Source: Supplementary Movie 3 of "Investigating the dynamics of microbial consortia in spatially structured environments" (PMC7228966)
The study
The authors built a microfluidic device (MISTiC) that holds small E. coli populations in growth chambers (10 × 50 × 1 µm, a monolayer of cells) under continuous media flow, and use it to test how spatial arrangement and changes in the medium affect gene expression, growth and interactions between strains.

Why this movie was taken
It follows two amino-acid auxotrophs grown mixed in the same chambers: ΔmetA, which cannot make methionine (GFP, green), and ΔpheA, which cannot make phenylalanine (RFP, red). Both reporters are IPTG-inducible. Four chambers are shown side by side, each as phase contrast (grey) overlaid with fluorescence, paired with a black-and-white mask of the segmented cells (apparently to the right of each image). The medium contains methionine and phenylalanine until the marked media switch (60 min), when both are removed; IPTG stays. Cells that outgrow a chamber are carried away by the flow. One image every 10 min; the clock (h:min) runs from 00:00 to 15:00. Scale bar 5 µm.

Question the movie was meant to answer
How do individual cells of the two strains grow in mixed chambers before and after the two amino acids are removed?

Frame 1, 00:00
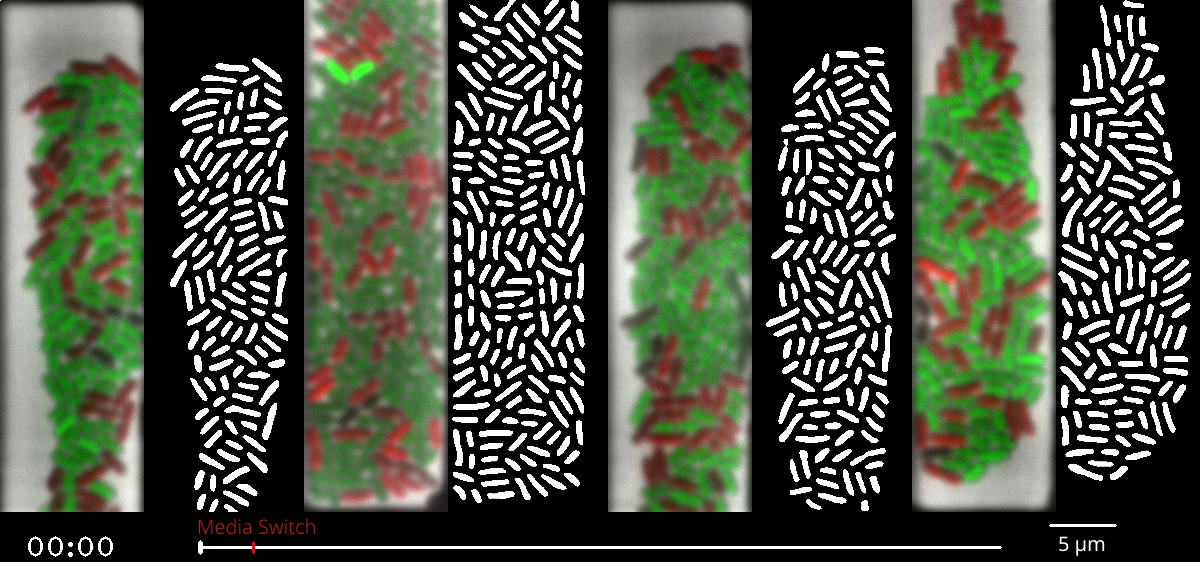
Two E. coli strains share each chamber as a single layer of cells, and each lacks one enzyme needed to make an amino acid. ΔmetA cells, marked by GFP, cannot carry out the first committed step of methionine synthesis. ΔpheA cells, marked by RFP, lack the chorismate mutase/prephenate dehydratase that leads to phenylalanine. Every protein needs both amino acids, so each strain depends on uptake, for now from the medium.

Removing both supplies at 60 min will test whether each strain can live on what the other releases: ΔpheA can still make methionine, and ΔmetA phenylalanine. In other work, E. coli starved of an amino acid accumulates uncharged tRNA and slows growth through ppGpp. Any rescue here would need leaked amino acids to reach a neighbour before the flow removes them.

At 00:00 both strains are still fed. ΔmetA is the majority in all four chambers, with ΔpheA scattered among it as single cells and small clusters, probably sisters that stayed together after division, so most cells lie within a few cell lengths of the other strain. The second chamber is nearly full, while the others still have room to expand. Reporter level varies from cell to cell, and a few cells show almost none. The mostly short rods fit regular division, but one frame cannot show growth rate.

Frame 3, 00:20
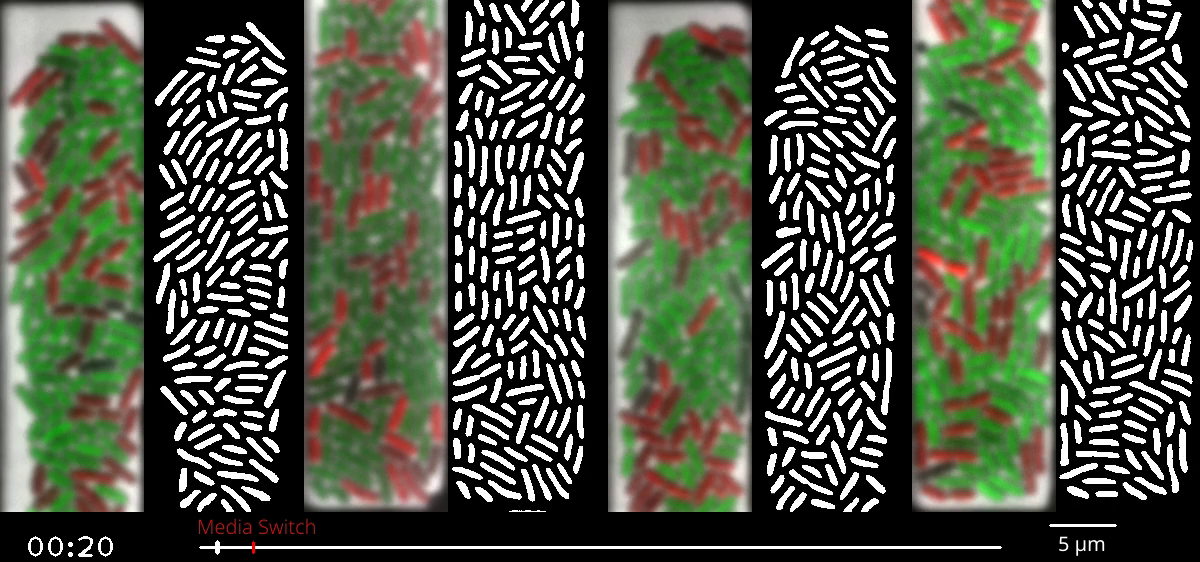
Both strains are still fed and growing, so this interval is the baseline before the switch. In the first and third chambers the colonies expand toward the closed end and the empty side. In the fourth, ΔmetA and ΔpheA cells together fill the gap at the closed end and also push outward, while a bright ΔpheA cell near mid-chamber hardly moves.

The nearly full second chamber shows how confined growth becomes outflow. Its cells shift away from the closed end, and in the first ten minutes those nearest the exit travel farthest, as expected if each cell is pushed by the summed elongation behind it. The very bright ΔmetA pair leaves the field this way, so its loss does not suggest death.

ΔpheA clusters travel largely intact among ΔmetA cells, so the strains stay interspersed and ΔmetA remains the majority. No clear difference in their growth is visible over 20 minutes. This growth probably runs on the supplied amino acids, so it says nothing yet about cross-feeding.

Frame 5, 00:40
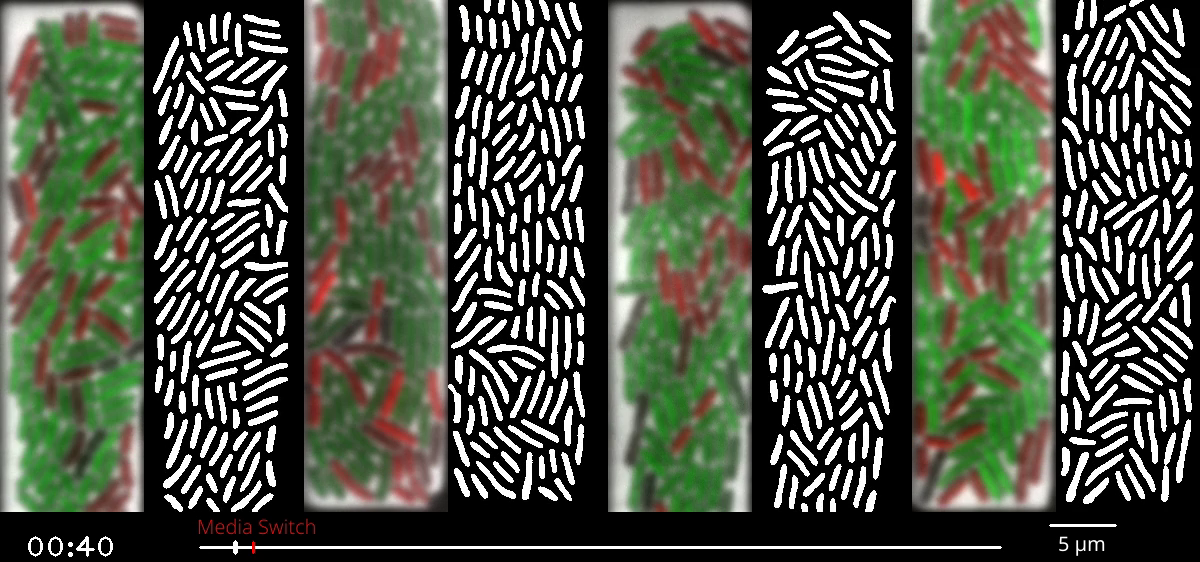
Both strains now grow at their fastest on supplied methionine and phenylalanine: ΔmetA and ΔpheA rods alike elongate at about 1.1 per hour, a doubling time near 37 minutes, and the typical rod lengthens from 2.0 to 2.7 µm because elongation outpaces division. In the first chamber a cell with almost no reporter lengthens and pivots toward the chamber's long axis, so weak fluorescence there does not mean a dead cell.

With the fourth chamber's closed end packed, growth can only push outward: the bright ΔpheA cells that earlier barely moved now travel several micrometres. Many rods in the third and fourth chambers turn along the outflow, probably aligned by wall confinement and stretching flow.

In the third chamber most of the outermost ΔpheA cluster is pushed out of view and ΔmetA takes its place. The view covers about 38 µm from the closed end of a 50 µm chamber, so these cells are still short of the flow channel. The change reflects position rather than fitness: the outermost cells are lost first, and later changes in strain ratio must be separated from this.

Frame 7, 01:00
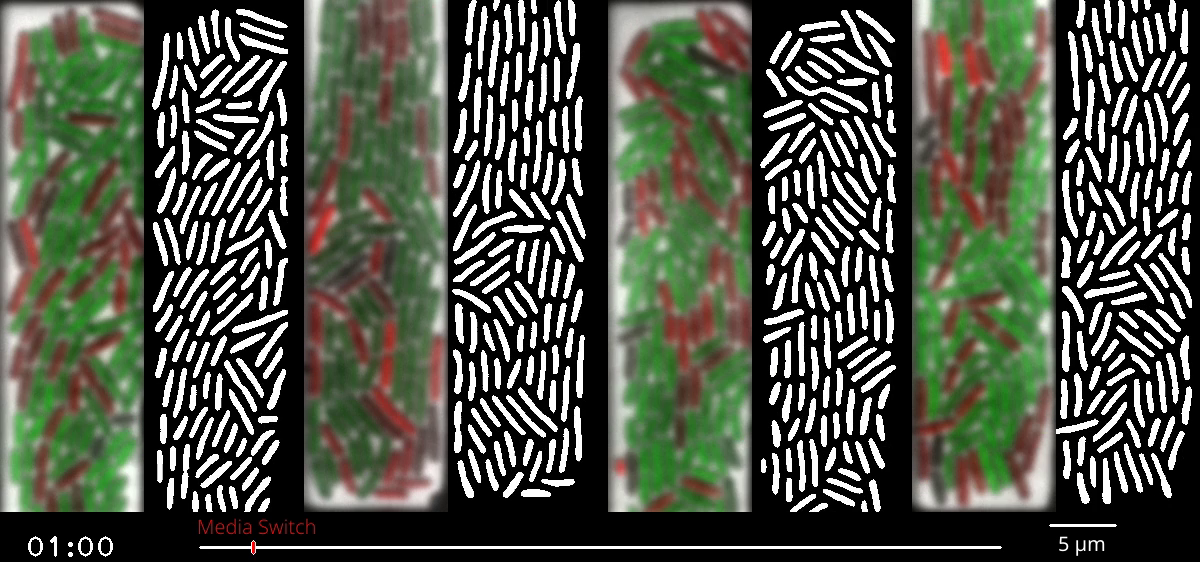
Both strains are still growing at the marked switch, but their growth has already begun to slow. Until 00:50 ΔpheA and ΔmetA rods keep elongating at about 1.1 per hour; between 00:50 and 01:00 both fall together to about 0.6 per hour, a doubling time of just over an hour, in all four chambers. In the first chamber, mid-depth cells move about 3.7 µm outward in the first ten minutes and only about 1.4 µm in the next. The fourth chamber's bright ΔpheA pair hides the change, still covering 4 µm, because cells farther out are pushed by more neighbours.

The drop occurs in chambers that filled at different times, so crowding alone is an unlikely cause. The new medium may have reached the cells slightly before the mark, or the fed medium may already have been limiting; the frames cannot say which.

The outer half of the second chamber becomes an array of parallel rods, while cells deeper in remain disordered. Neither strain is ahead, so the fed comparison is even.

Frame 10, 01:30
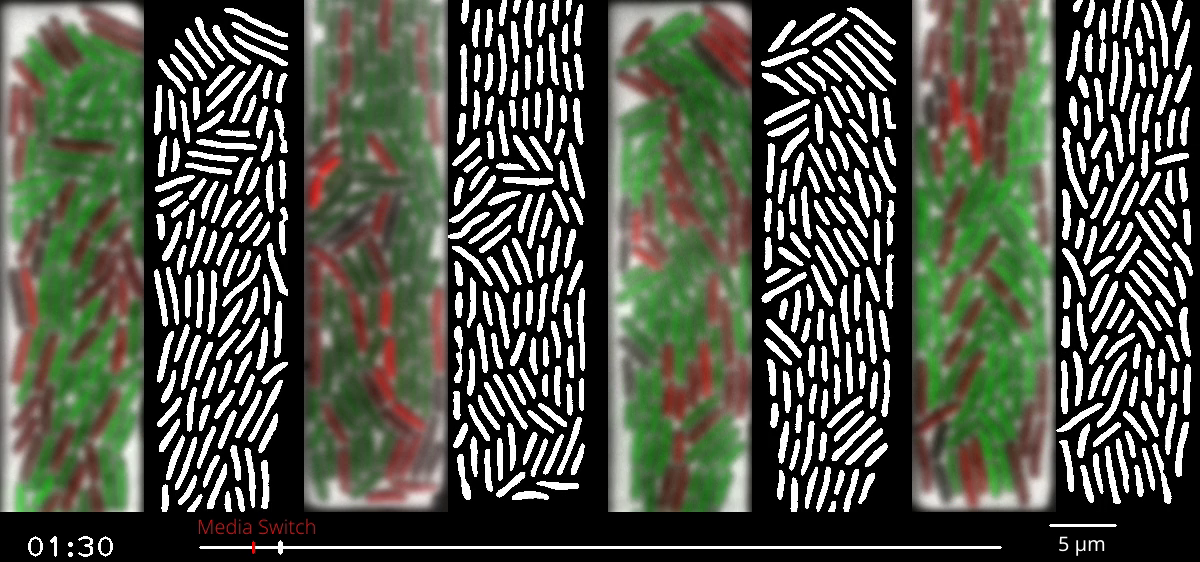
Both strains keep growing after methionine and phenylalanine are withdrawn, but they slow step by step and begin to part. ΔpheA rods elongate at about 0.58 per hour just after the switch and 0.47 by 01:30, while ΔmetA rods fall from 0.46 to 0.34. The gap is small, but by 01:30 ΔpheA leads in all four chambers. In the packed fourth chamber the bright ΔpheA pair takes about twenty minutes to cover the 4 µm it previously covered in ten, then leaves the view.

Neither strain has stopped. At mid-depth in the first chamber, ΔpheA rods at the wall and adjacent ΔmetA rods both lengthen visibly, and the ΔpheA group at the third chamber's closed end becomes a tight, parallel block.

Residual medium, internal pools and protein turnover probably sustain this growth, while falling tRNA charging may begin to restrain ribosome synthesis through ppGpp. Methionine may be running short sooner than phenylalanine, but a rate difference alone does not identify the cause. Cross-feeding could contribute, and cannot yet be distinguished from reserves.

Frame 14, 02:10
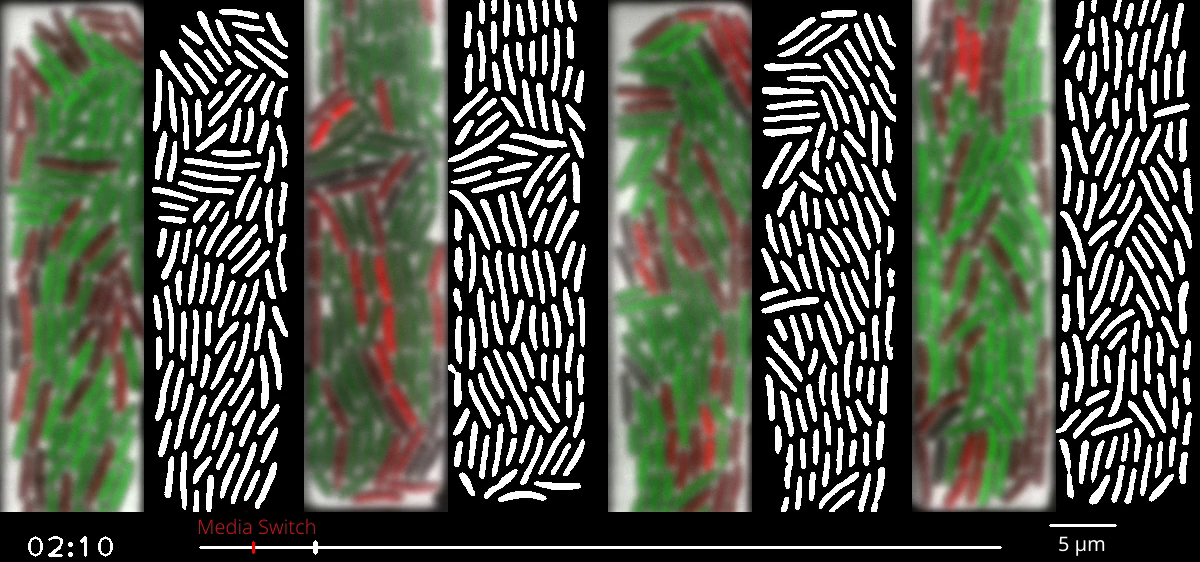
Growth slows further and the two strains diverge: 70 minutes after the switch ΔpheA still elongates at about 0.27 per hour and ΔmetA at about 0.18. Over these 40 minutes that means doubling times of roughly two and a quarter hours for ΔpheA and three for ΔmetA. ΔpheA also divides more: about 26 divisions are visible against about 10 in ΔmetA, although ΔmetA cells are more numerous.

The outflow shows the sum of both. In the fourth chamber, bright ΔpheA cells in the outer part move about 5 µm in 40 minutes, and in the second a tilted ΔpheA pair moves about 4 µm. A mid-depth ΔpheA rod in the second chamber lengthens by about a quarter. In the third chamber, rods near the closed end turn sideways into free space by the wall, so some growth does not appear as outflow.

Amino-acid limitation probably now sets the pace, and bites harder on ΔmetA. ΔpheA may have more phenylalanine available, from reserves, traces in the device or release by ΔmetA; reporter brightness cannot separate these.

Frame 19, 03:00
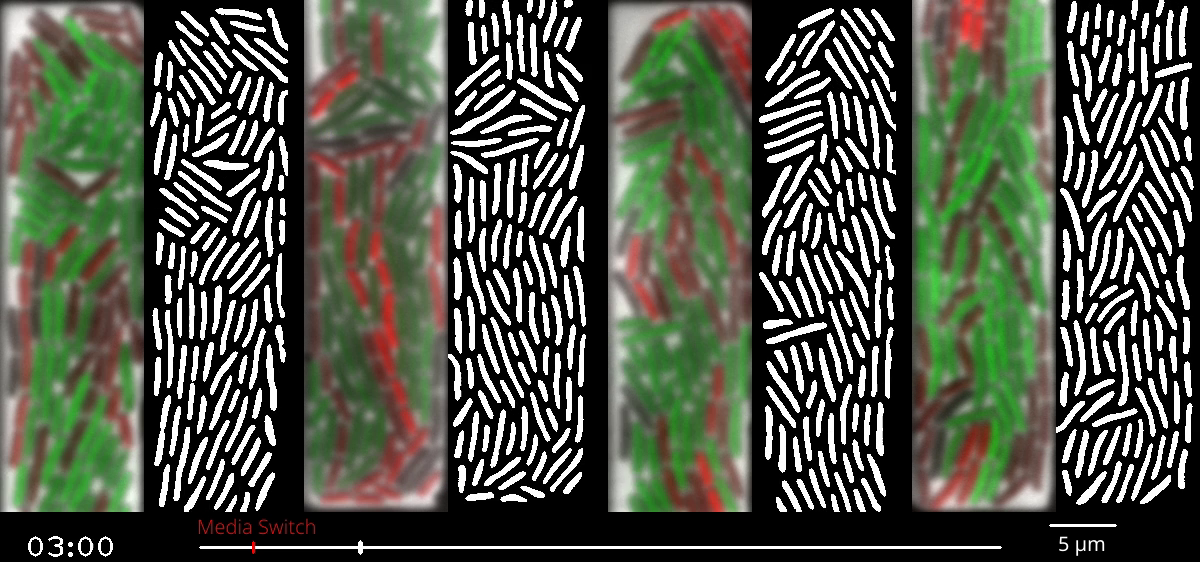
ΔpheA keeps growing and dividing while ΔmetA falls toward arrest. Between 02:10 and 03:00, ΔpheA rods elongate at about 0.21 per hour, a doubling time near three hours, and ΔmetA rods at about 0.11, near six. About 29 divisions are visible in ΔpheA and 8 in ΔmetA, and ΔpheA cells within 13 µm of the second chamber's closed end rise from 14 to 22.

Outflow is modest because it averages the two strains. The bright ΔpheA cells in the outer fourth chamber and the tilted ΔpheA pair in the second each move only about 2 to 2.5 µm in 50 minutes. In the first chamber, two end-to-end ΔpheA rods, perhaps sisters, hinge into a V by 02:30. Neither strain visibly lyses.

The medium no longer supplies either amino acid, so each strain should be starving, yet starvation restrains them unequally. Protein turnover recycles amino acids but adds no net protein, so the lasting ΔpheA growth needs a net phenylalanine source: release by ΔmetA, leftover supply, or a trickle made without PheA. If exchange is the source, it is lopsided.

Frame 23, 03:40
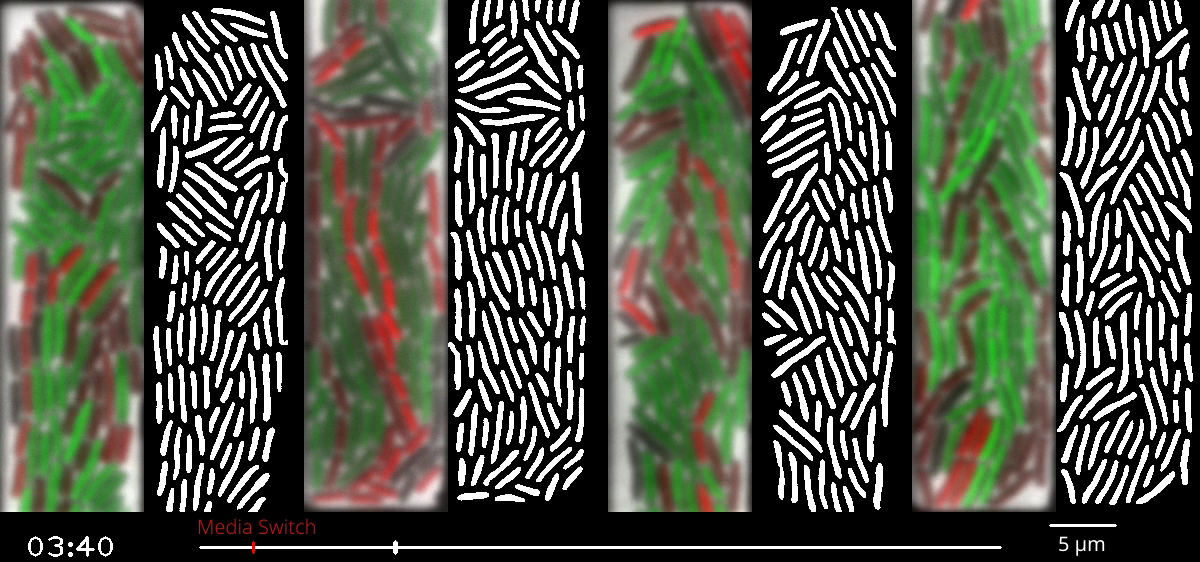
ΔpheA continues to gain on ΔmetA. ΔpheA rods elongate at about 0.16 per hour, doubling in four to five hours, while ΔmetA rods manage about 0.08. About 20 ΔpheA divisions are visible in these 40 minutes, with no clear net gain in ΔmetA. The strains also differ in shape: dividing ΔpheA rods have shortened to about 3 µm, while ΔmetA rods, which hardly divide, are near 4 µm.

The whole colony looks slow because the growing ΔpheA must push a mass of nearly idle ΔmetA. Outer ΔpheA cells in the second and fourth chambers creep about 2 to 2.5 µm in 40 minutes. The third chamber shows that some movement is only rearrangement: a transverse ΔmetA pair pivots toward the chamber's axis and advances in the first ten minutes, then holds nearly still, its length little changed. In the first chamber, ΔmetA neighbours close the gap inside the ΔpheA V.

Neither strain visibly lyses. ppGpp probably restrains both, more strongly in methionine-starved ΔmetA. ΔpheA can still make methionine, so if it leaks any, too little reaches ΔmetA to restore growth.

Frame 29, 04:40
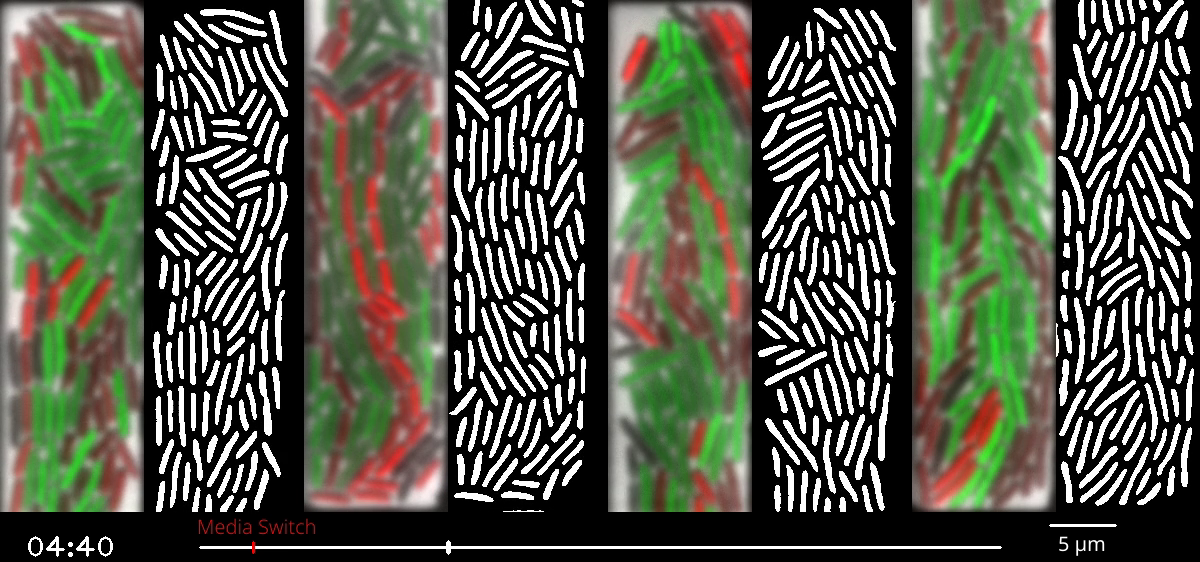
ΔmetA is now close to arrest while ΔpheA still proliferates, 3 h 40 min after the switch. ΔpheA rods elongate at about 0.12 per hour, doubling in five to six hours; ΔmetA rods at about 0.04, which would take some seventeen. About 18 ΔpheA divisions are visible against about 6 in ΔmetA. Dividing faster than they elongate, ΔpheA cells have shortened to about 2.8 µm, whereas ΔmetA rods stay near 4 µm.

ΔpheA growth shows as crowding within its own families. Where two ΔpheA files meet in the second chamber, rods turn sideways and stack, and along its wall other ΔpheA cells buckle into a zigzag. In the fourth chamber, the bright ΔpheA bundle at the closed end lengthens outward between ΔmetA rods. At the third chamber's closed end, ΔpheA rods pivot toward the chamber axis.

Neither strain visibly lyses. Sustained ΔpheA growth makes stored phenylalanine a less likely sole source, but release by ΔmetA remains unproven. Brighter reporters need not mean recovery: with IPTG present, slow growth dilutes stable protein less, and display scaling could contribute.

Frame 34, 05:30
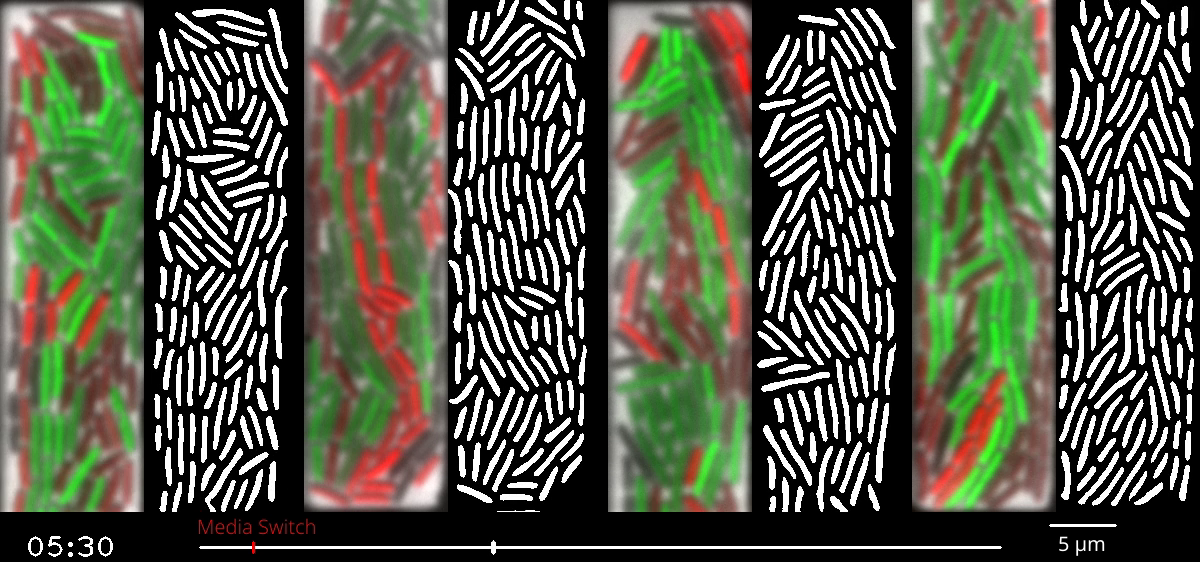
ΔpheA keeps multiplying four and a half hours after the switch, and now matches ΔmetA in number. About 207 cells of each strain are in view, against 149 ΔpheA and 277 ΔmetA at the switch. ΔpheA rods elongate at about 0.11 per hour, a doubling time between six and seven hours. ΔmetA rods manage only about 0.02 to 0.03, close to arrest, and almost none divide.

The gain is clearest deep in the chambers, where no cells can enter from outside. Within 13 µm of the fourth chamber's closed end, ΔpheA rises from 21 to 25 cells in 50 minutes while ΔmetA holds at about 10. This is growth, not washout by position: the ΔpheA families there enlarge and push their ΔmetA neighbours outward.

Outflow stays small, about 1.5 µm in the outer part of each view, because roughly half the biomass is no longer expanding. Neither strain visibly lyses. Any phenylalanine source for ΔpheA lasts, whereas methionine reaching ΔmetA is too scarce, despite close mixing; flow may remove much of what leaks.

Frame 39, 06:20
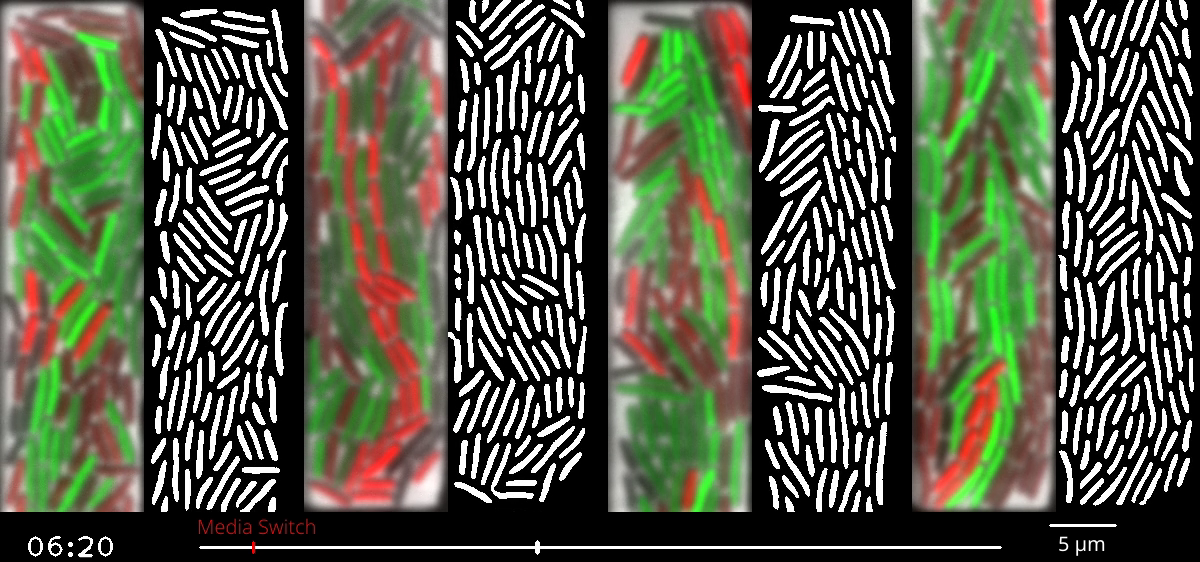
ΔpheA growth holds steady at about 0.11 per hour while ΔmetA stays almost arrested at about 0.02, more than five hours after the switch. ΔpheA families at the fourth chamber's closed end grow from 25 to 30 cells, against 8 ΔmetA cells left there, and about ten ΔpheA divisions are visible overall against about one in ΔmetA.

ΔpheA therefore supplies most of the remaining push. The ΔpheA V in the outer second chamber again advances about 1.5 to 2 µm in 50 minutes, and the fourth chamber's bright ΔmetA rods are carried outward by a similar distance without clear elongation of their own. In the first chamber a nearly transverse ΔmetA rod at mid-depth turns oblique with its neighbours, probably under the same pressure.

Neither strain visibly lyses. In other work, ΔmetA cells scattered among prototrophic E. coli grew at 0.20 per hour on leaked methionine (PMC12936941). ΔmetA here is far slower, so its ΔpheA neighbours seem to release much less methionine, or flow removes it. What feeds ΔpheA, release by ΔmetA or another trickle of phenylalanine, is not shown.

